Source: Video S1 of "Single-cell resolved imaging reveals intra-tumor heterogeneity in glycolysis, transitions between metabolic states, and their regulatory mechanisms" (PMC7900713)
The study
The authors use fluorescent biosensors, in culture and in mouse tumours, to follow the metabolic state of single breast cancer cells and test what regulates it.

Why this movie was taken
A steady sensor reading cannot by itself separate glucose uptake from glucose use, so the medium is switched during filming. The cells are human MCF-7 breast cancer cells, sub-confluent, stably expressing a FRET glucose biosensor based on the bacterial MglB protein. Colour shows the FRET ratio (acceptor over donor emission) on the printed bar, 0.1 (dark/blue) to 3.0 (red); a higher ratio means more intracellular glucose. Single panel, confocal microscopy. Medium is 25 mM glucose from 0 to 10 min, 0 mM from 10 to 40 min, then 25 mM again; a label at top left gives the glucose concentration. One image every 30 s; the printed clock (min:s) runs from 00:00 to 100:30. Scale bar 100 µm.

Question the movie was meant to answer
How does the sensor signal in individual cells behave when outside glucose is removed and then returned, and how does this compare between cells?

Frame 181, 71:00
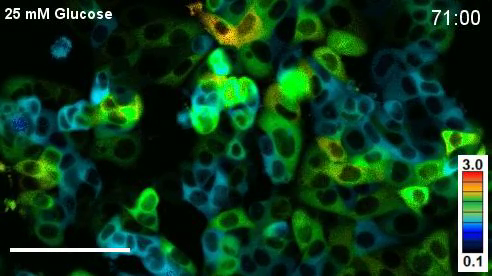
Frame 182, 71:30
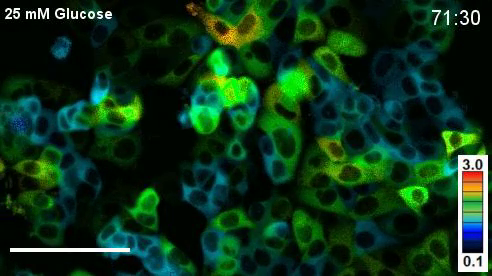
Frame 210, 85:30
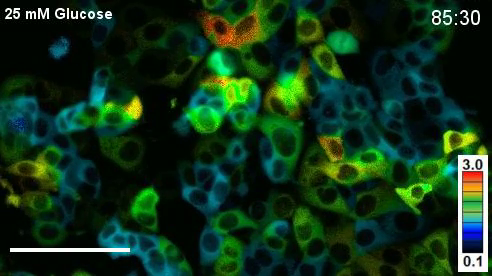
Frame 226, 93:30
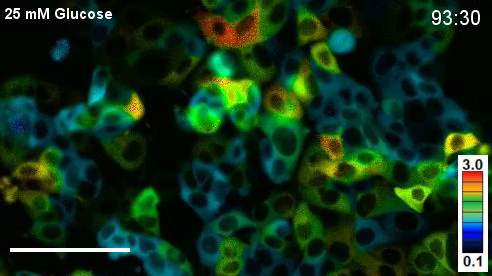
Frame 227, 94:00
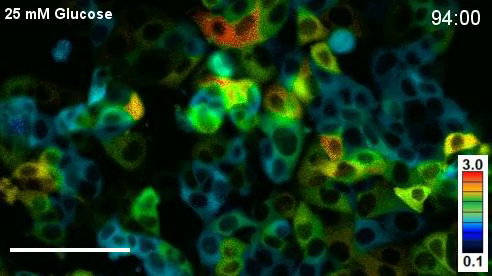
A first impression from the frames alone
A mitotic-looking cell loses its sensor ratio in constant 25 mM glucose and ends below its own zero-glucose level. Seen: sensor fills the nucleus by about 67:00 and the cell rounds up. The ratio holds until about 80:00, then falls to below the level it had after 30 minutes without glucose. Its partner, which had tracked it through emptying and early refilling, stays high. The drop comes more than ten minutes after the nucleus filled, so sensor redistribution alone is a poor explanation. A fall below the starved level is hard to explain by glucose alone unless some glucose remained at 39:00; pH or another mitotic effect on the fluorophores is a real alternative. Inference: a mid-mitotic fall in GLUT entry, faster phosphorylation, or a sensor effect.

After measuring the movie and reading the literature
Many dividing cancer cells briefly lose glucose-sensor signal
A breast cancer cell rounding up as if to divide loses most of its glucose-sensor signal although its medium is full of glucose; several, but not all, other dividing cells in the same paper's movies do so too, and a figure in the paper already plots the dip without discussing it.

What cannot be tested comes first. No movie here shows the glucose-blind D183A sensor or a pH sensor through mitosis, donor and acceptor cannot be separated from the colour display, and the target cell is never seen to divide. The cause is therefore open.

The colour change itself is real. The target's nucleus fills over frames 170-176, the cell rounds, and in constant 25 mM glucose its hue goes from 111 to 181 while its partner goes from 111 to 94. It separates from two neighbours for good at frame 185, about 6-7 min after nuclear filling, and steepens after about 82 min. Its intensity is steady and unsaturated.

The most striking part of the claim is weaker than it looks. The cell ends below its own starved level only because it had not emptied: its final hue equals the starved median of the field, 180. One interphase neighbour also fell to 180 late in the movie.

Is it mitosis? I measured 13 round or rounding cells in this movie, mmc3 and mmc5, picked by eye. Six fall clearly, two slightly, two were already low, and three do not fall. The best positive case, E6 in mmc3, goes from 85 to 157-164 on rounding and back to 93 in its daughters, though part of it is clipped. A T47D cell makes the same cycle with little clipping, 99 to 156 to 116. In mmc3 all 5 scored splitting cells regained ratio. The negatives matter: M3 opened its nucleus near frame 8, did not fall before glucose was removed, and later refilled without a nucleus; mmc5 B stayed high while round in 25 mM; another mmc5 cell only stalled in refilling. M2 was low before dividing, but its recovery coincides with glucose return.

The paper already plots this. Figure 2C, 100 MCF-7 cells aligned on division, dips at time 0 in all four classes, while the text calls the traces broadly flat. Figures 1E, 7D, S1 and S2 do not resolve it.

A real fall in glucose is plausible. Mitotic acidification, known in H1299 cells (PMC10281514), is a live rival. Lower lactate output in mitotic leukaemia cells (PMC7536222) argues against simple overuse of glucose, if it carries over. Filming D183A cells through division would decide. The claim I keep covers the cells counted here, in MCF-7 and one T47D cell, and no wider group.

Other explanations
(a) Sensor, pH or other mitotic effect on the fluorophores, about 30%. For: pH falls in mitosis and recovers in daughters in H1299 (PMC10281514); E6 drops within one frame interval. Against: M3 and mmc5 B do not drop, and modest acidification should dim Citrine only by a few per cent (inference from its pKa). Not tested.
(b) Switch to a low state unrelated to mitosis, about 10%. For: 1 interphase neighbour with intact nucleus goes from hue 122 to 180 over frames 195-240; another never refilled. Against: timing with nuclear filling, repeats.
(c) Dying or arrested cell, about 10%. For: no division by 100:30; a persistently round cyan cell in mmc3. Against: smooth rounding, no blebs, stable intensity.
(d) Rounding optics or saturation, about 10% for the target. For: clipping in mmc3. Against: target is unsaturated and diverges while still oval.
(e) Redistribution into the nucleus alone: disfavoured; the steep fall is about 15 min later.

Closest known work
Nearest: PMC7900713 (source; opened): same sensor and line, dip at division plotted in Figure 2C. Left as new: only 30-s timing in one undivided cell, and that some dividing cells do not dip.
PMC10281514 (opened, passages): pH falls in mitosis and recovers in daughters, H1299; same time shape, different quantity.
PMC7536222 (opened, passages): lactate efflux and mitochondrial ATP synthesis fall in mitosis, L1210; free glucose not measured in the passages read.
PMC5730373 (not opened; abstract only): AMPK reporter dynamics.
Searches 27-30 and 37-39 gave no other paper on free glucose through mitosis in single mammalian cells.

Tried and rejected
Bleaching, lamp drift and display scaling (neighbours move oppositely). Repeated or blank frames. Saturation in the target. 'Below the starved level' as a special anomaly. A universal mitotic drop (3 of 13 do not fall). mmc4 scoring (too small). Donor and acceptor traces (not recoverable). The mmc3 clock implies 60 min in all, but rounding to splitting takes 8-12 frames and the text says 10 h, so I give its times in frames only. Cells were found by eye, not by a blind or complete count.

